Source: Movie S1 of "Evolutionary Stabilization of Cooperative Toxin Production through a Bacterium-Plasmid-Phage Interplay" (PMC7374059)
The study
The authors work with the gut pathogen Salmonella enterica serovar Typhimurium SL1344, which carries a plasmid encoding the toxin colicin Ib (gene cib) and four prophages in its genome. They use fluorescent reporters to follow single cells under conditions that affect toxin production and prophages.

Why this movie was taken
It follows wild-type bacteria carrying a plasmid with gfp under the cib promoter, growing in a CellASIC ONIX microfluidic plate at 37 °C. Green reports cib promoter activity; grey is bright-field. The frames seen show one merged view; the caption also lists a GFP-only part (B), not seen in these frames. Medium: LB for about 3 h, LB with 100 µM DTPA (iron chelator) for 20 min, LB with DTPA and 0.5 µg/ml mitomycin C (DNA-damaging drug, triggers the SOS response) for 20 min, then LB with DTPA. The printed label names the current medium. Spinning disk microscope, 100× objective, one image every 10 min; clock in h:min, 00:00 to 06:50. No scale bar visible.

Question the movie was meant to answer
How do reporter signal, growth and fate of individual cells behave over time as the medium is changed?

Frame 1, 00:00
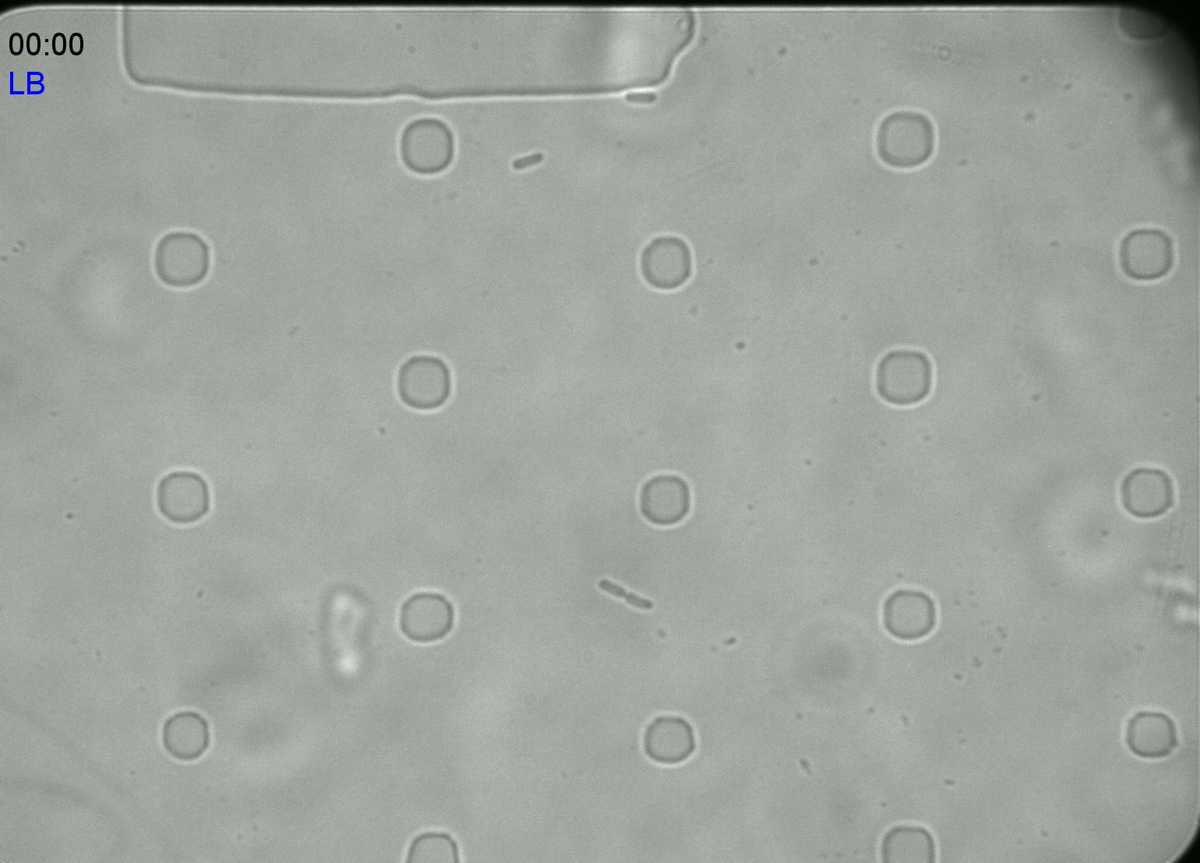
Salmonella is starting out here as a few isolated founder cells in rich medium, with colicin production apparently off. Each wild-type rod carries the colicin Ib plasmid, four prophages and a gfp copy of the cib promoter, so GFP will report when a cell turns on toxin transcription. From other work, two repressors hold this promoter down: LexA, which is inactivated when RecA senses damaged DNA (the SOS response), and Fur, which represses when iron is plentiful. DTPA should therefore relieve Fur repression and mitomycin C should relieve LexA repression. Mitomycin C can also wake the prophages, whose lysis proteins burst the host. That matters because colicin Ib is not known to have its own lysis gene, so cells may need another way to release it.

At present only three rods or rod pairs are clear, held in a shallow chamber whose square posts are part of the plate. The one in the lower centre is deeply pinched at its middle, so it is finishing division and is probably growing actively. No cell shows GFP above background, as expected with LB supplying iron and no drug damaging DNA. Cells are intact, giving a baseline for growth, promoter activity and survival.

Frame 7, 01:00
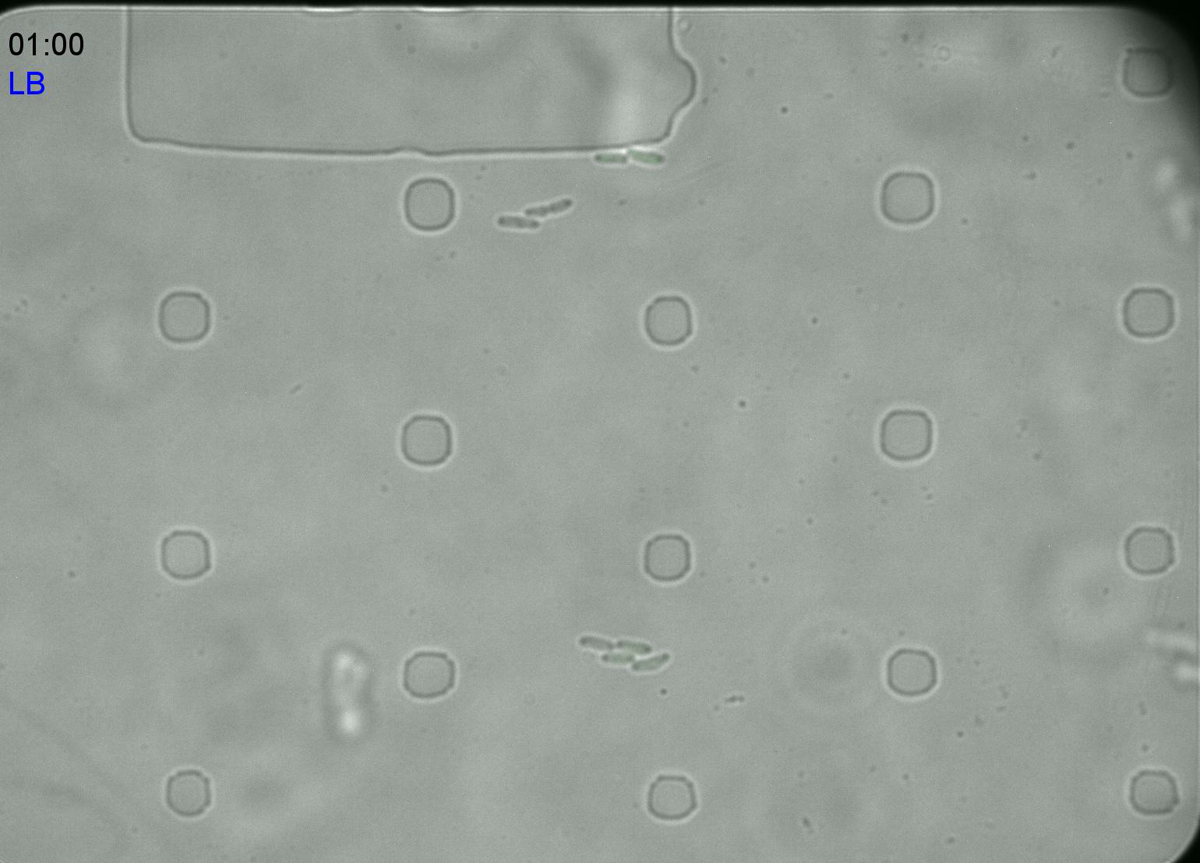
The founders have left any lag and are dividing in rich medium, with only weak cib promoter activity. The lower pair separated within 10 min and became four cells by about 00:40, a cycle of roughly 30 min. The rod near the upper post split by 00:30 and one daughter is pinching again, while the founder against the chamber wall divided by 00:40. Daughters slide alongside each other as they elongate.

GFP appeared faintly in the wall founder from 00:20 and persists in both daughters. In the lower pair it appeared in one sister from 00:30 and is now weakly visible in three of the four descendants, while the fourth and the third lineage stay near background. The promoter is therefore probably leaking at a low, uneven level rather than fully off. Brief LexA or Fur derepression, or plasmid copy number, could explain this, and stable GFP would pass to daughters. Continued division without filamentation or lysis argues against a strong SOS response or prophage induction.

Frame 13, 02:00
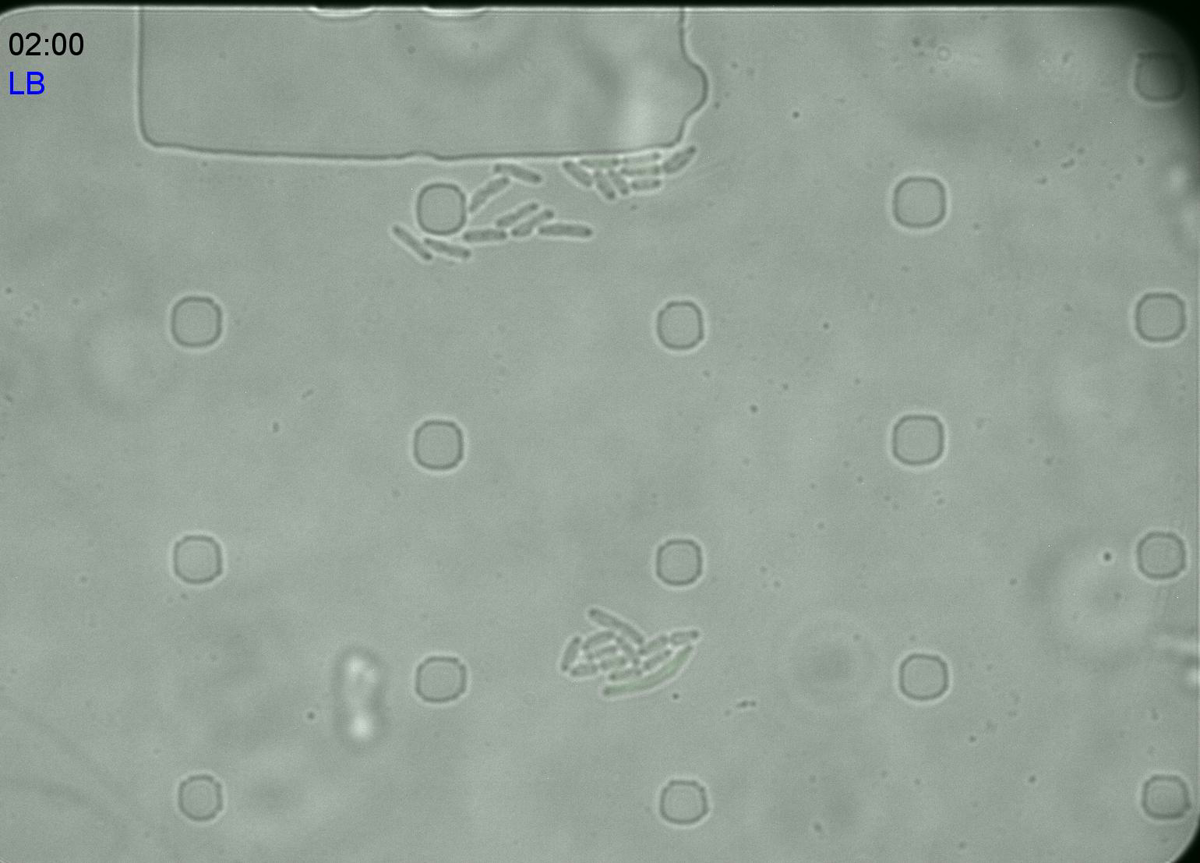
Most Salmonella keep doubling about every 30 min in rich medium, but one cell in the lower colony now seems to have uncoupled growth from division. The post lineage has reached about eight cells and the wall lineage eight or nine, all short rods. In the lower colony, one edge cell has elongated since about 01:20 without a visible septum. It is now a curved filament over twice its siblings' length, with somewhat more GFP than most of them.

Long shape plus cib promoter activity suggests spontaneous SOS: a stalled or broken replication fork could activate RecA, inactivating LexA so that cib is transcribed and SulA blocks the FtsZ division ring. A simple division delay is also possible, since the signal is still weak. This qualifies the earlier argument against SOS, at least for this cell. Elsewhere, GFP lingers in a few wall cells and is faint in others, consistent with dilution through division. No cell has lysed.

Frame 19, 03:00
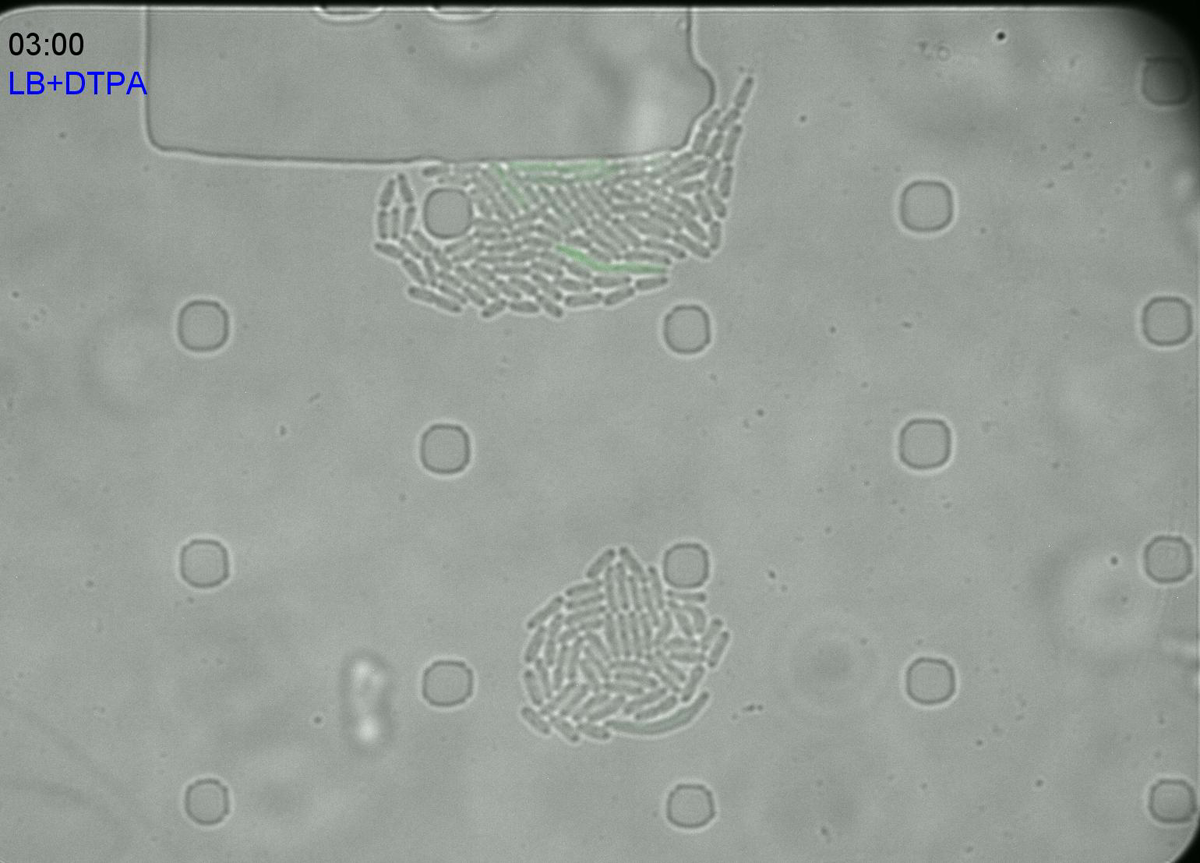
Salmonella is still growing exponentially, and a second cell has switched on the cib promoter more strongly, before iron chelation could be responsible. Both colonies have expanded about four- to fivefold, roughly two doublings in an hour, and the wall and post lineages have merged into one packed sheet.

Within that sheet, GFP rose in one cell from about 02:40 as it lengthened by more than half into a bent filament, now the brightest cell. DTPA is labelled only at this last frame, so this is rare induction in LB. Coupled elongation and promoter activity again point to spontaneous SOS, with LexA lost and SulA probably blocking division, though end-to-end cells could mimic part of its length.

The lower filament has taken another course: it stays one undivided cell, stops lengthening at about 02:30, and its GFP falls to near background between 02:40 and 03:00. Since it neither grew nor shed daughters, dilution cannot explain the fade. The cell may have stopped expressing and be leaking or degrading GFP, so it looks arrested rather than recovered; bleaching could contribute. Wall cells retain faint GFP, and no lysis is evident.

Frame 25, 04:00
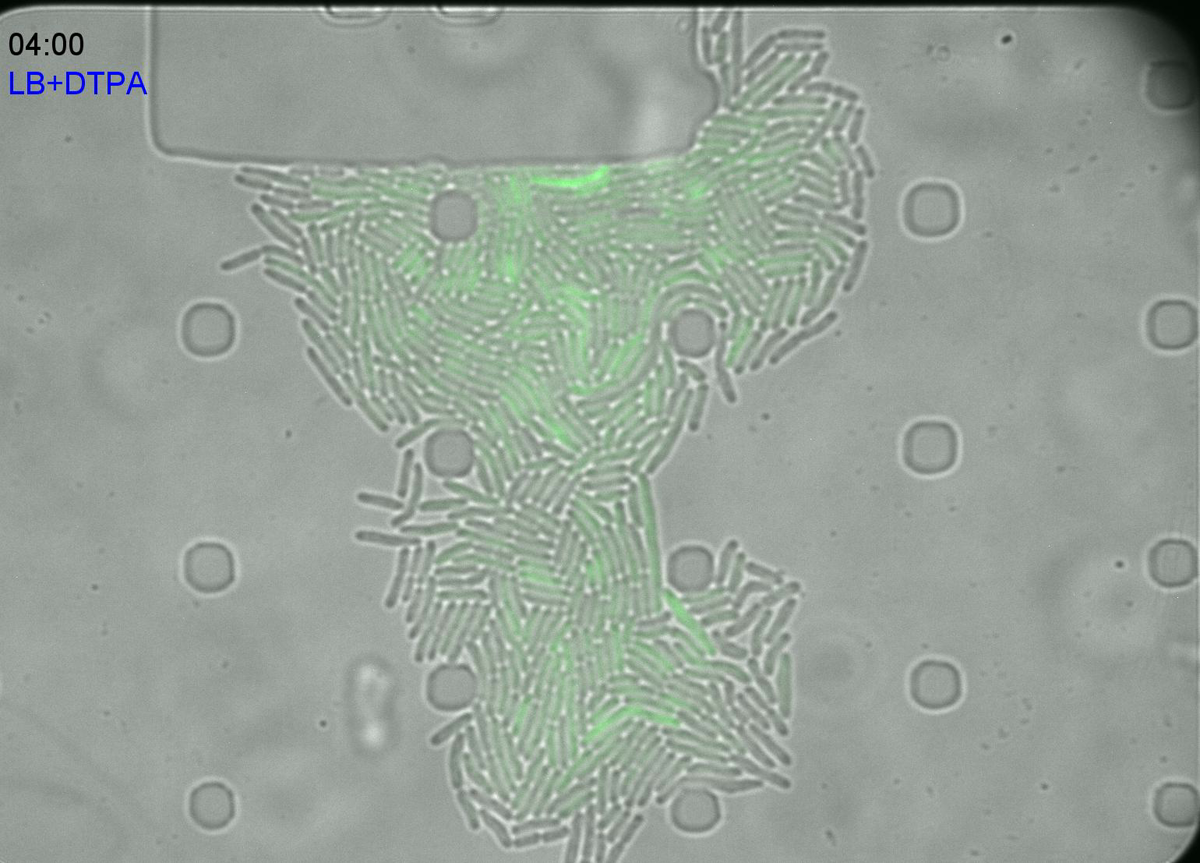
Salmonella is now switching on the cib promoter across the population, while still growing. Two cells in the lower colony brighten first, already at 03:10, ten minutes into DTPA and before mitomycin C is labelled at 03:20; a weak wider rise in the upper colony begins at 03:20. Fur relief, or spontaneous SOS with iron chelation added, fits these early responses. The strong general rise comes at 03:40-04:00, after mitomycin C is withdrawn. That fits lasting DNA damage: RecA keeps inactivating LexA, and GFP appears after a lag. With iron chelated, both repressors are probably lifted; in batch cultures either treatment alone gave low signal and both together high signal in most cells (PMC4675545).

The response is uneven, with a very bright cell against the wall and dim rods at the colony margins. Crowded neighbours may add stray light to interior cells.

Biomass expands over threefold and the colonies meet by 04:00. Many edge rods look longer, consistent with SulA beginning to block division. The filament bright at 03:00 apparently keeps elongating without dividing, bends round a central post and dims as growth dilutes its GFP; it stays dim while neighbours brighten. The lower filament also remains undivided and dim. No lysis is visible.

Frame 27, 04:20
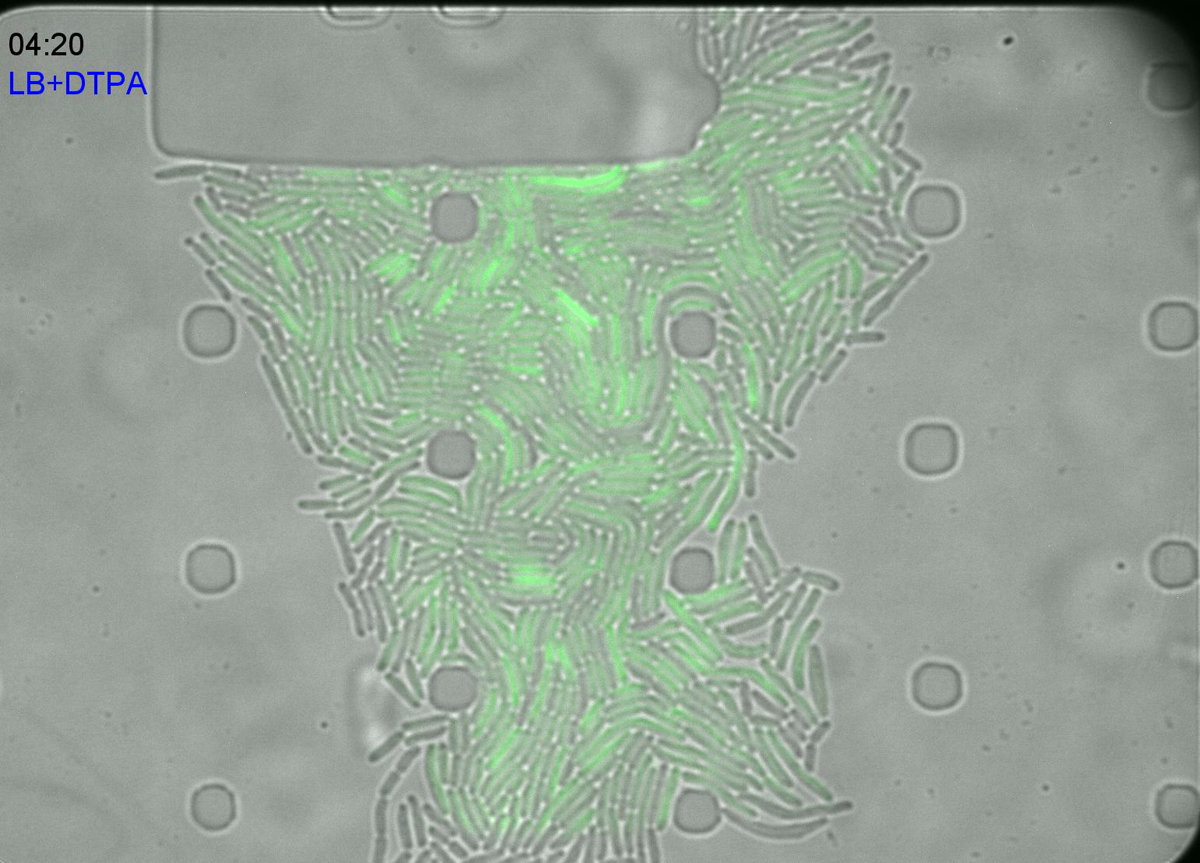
Salmonella is deepening its cib response after mitomycin C has gone, still without bursting. GFP rises through 04:10 to 04:20, and many rods that were near background, including those toward the right margin, are now visibly positive. Growth keeps diluting the reporter, as the colony spreads by roughly a quarter, so rising brightness means GFP is being made and maturing faster than it is diluted. Drug adducts and crosslinks probably persist, keeping RecA active and LexA low, while DTPA keeps Fur relieved.

The response remains graded: one central cell brightens sharply, small groups of side-by-side rods share high signal, probably as siblings, and some left-margin cells stay dim. Damage load or plasmid copy number could set these levels.

Many cells are longer and some curve at the lower right margin, consistent with SulA blocking division while elongation continues. Even the brightest cells remain intact, so strong promoter activity alone has not yet led to lysis. Prophage programmes, if induced, may still be assembling phage and lysis proteins.

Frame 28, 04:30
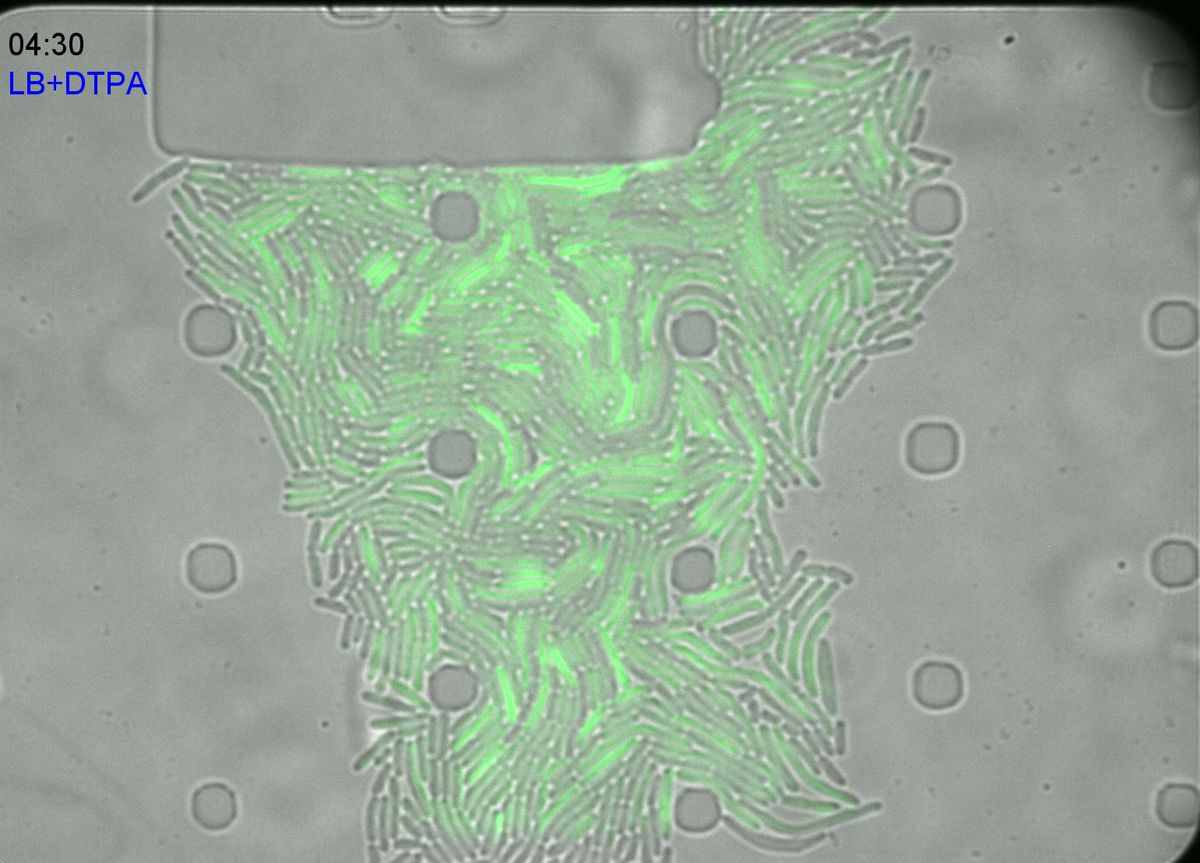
Salmonella is still raising cib promoter activity 30 min or more after mitomycin C was withdrawn, and the response is becoming more uneven. The bright central rod has intensified, several neighbours that were only moderate at 04:20 now stand out, and many margin cells remain dim. GFP is still outpacing dilution, since the colony also pushes outward on both flanks. Persistent DNA lesions probably keep LexA low while chelation keeps Fur inactive; maturation of GFP already made could also contribute.

Long, curved cells bend around the posts and at the lower right margin, fitting continued elongation with division held back by SulA, though crowding also bends rods. One very long filament wrapped round a central post stays nearly free of GFP among bright neighbours, so blocked division and strong cib expression do not always go together.

The brightest cells remain intact and no cell is seen to disappear. Half an hour after damage the population is therefore committed to expression but not yet to lysis; any induced prophage is probably still in its latent phase.

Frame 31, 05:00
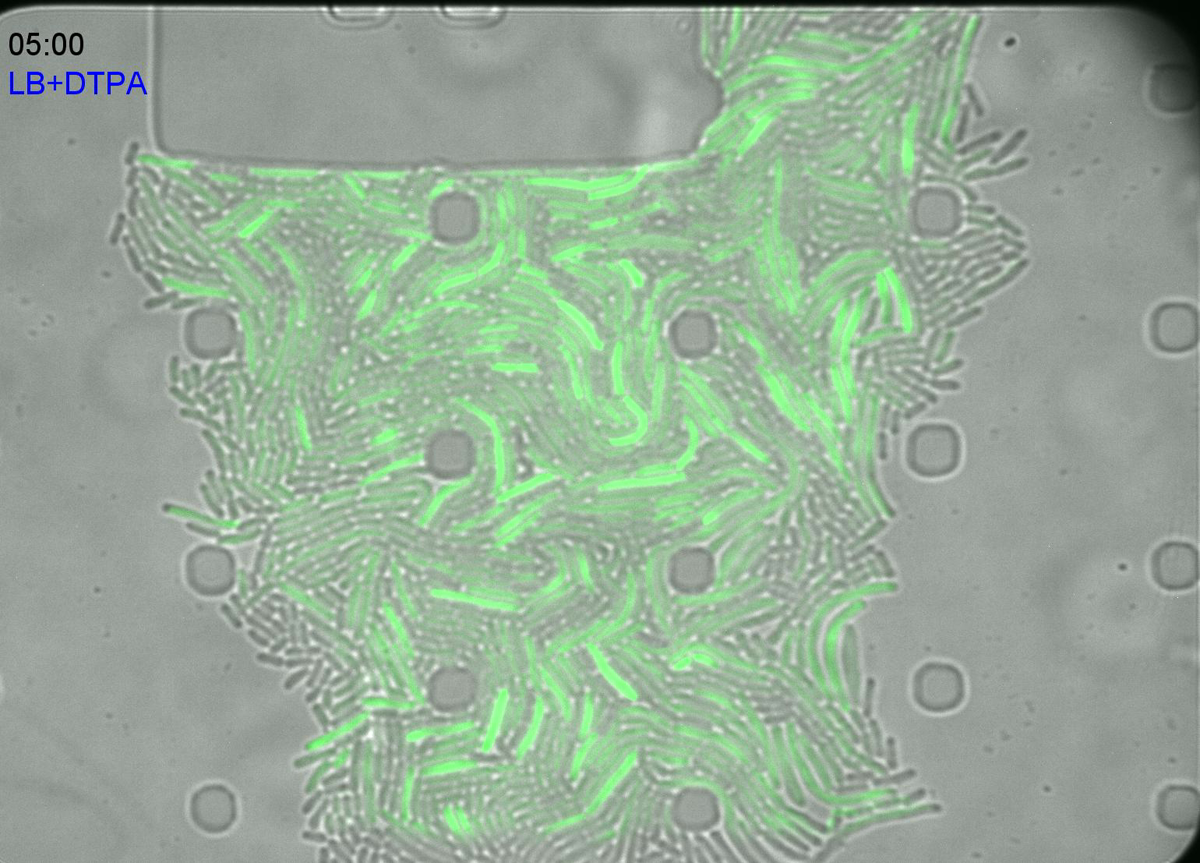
Salmonella is now separating into fates: many cells are recovering from the SOS response and dividing again, a minority remain elongated with strong cib promoter activity, and the first cells disappear. Along the right margin, long rods resolve into clusters of short, dim cells between 04:40 and 05:00, and short rods also fill the left margin. These cells have probably repaired their DNA, so RecA activity falls, LexA reaccumulates and Lon protease clears SulA, releasing FtsZ to build septa. Their dimness despite continuing DTPA suggests that Fur relief alone does not sustain strong cib expression. Growth and division dilute the GFP they already made. The division block was therefore transient for many cells.

Other cells keep brightening: curved filaments at the lower right margin gain GFP as they lengthen, probably because their lesions are unrepaired.

Between 04:50 and 05:00 a bright cell pressed against the lowest central post vanishes, and the very long, dim filament wrapped round a central post vanishes too, with neighbours closing over both sites. Loss within 10 min fits envelope rupture, probably by prophage lysis proteins about 80-100 min after mitomycin C was withdrawn or earlier damage in the filament's case. The dim filament shows that strong GFP is not required for a cell to be lost.

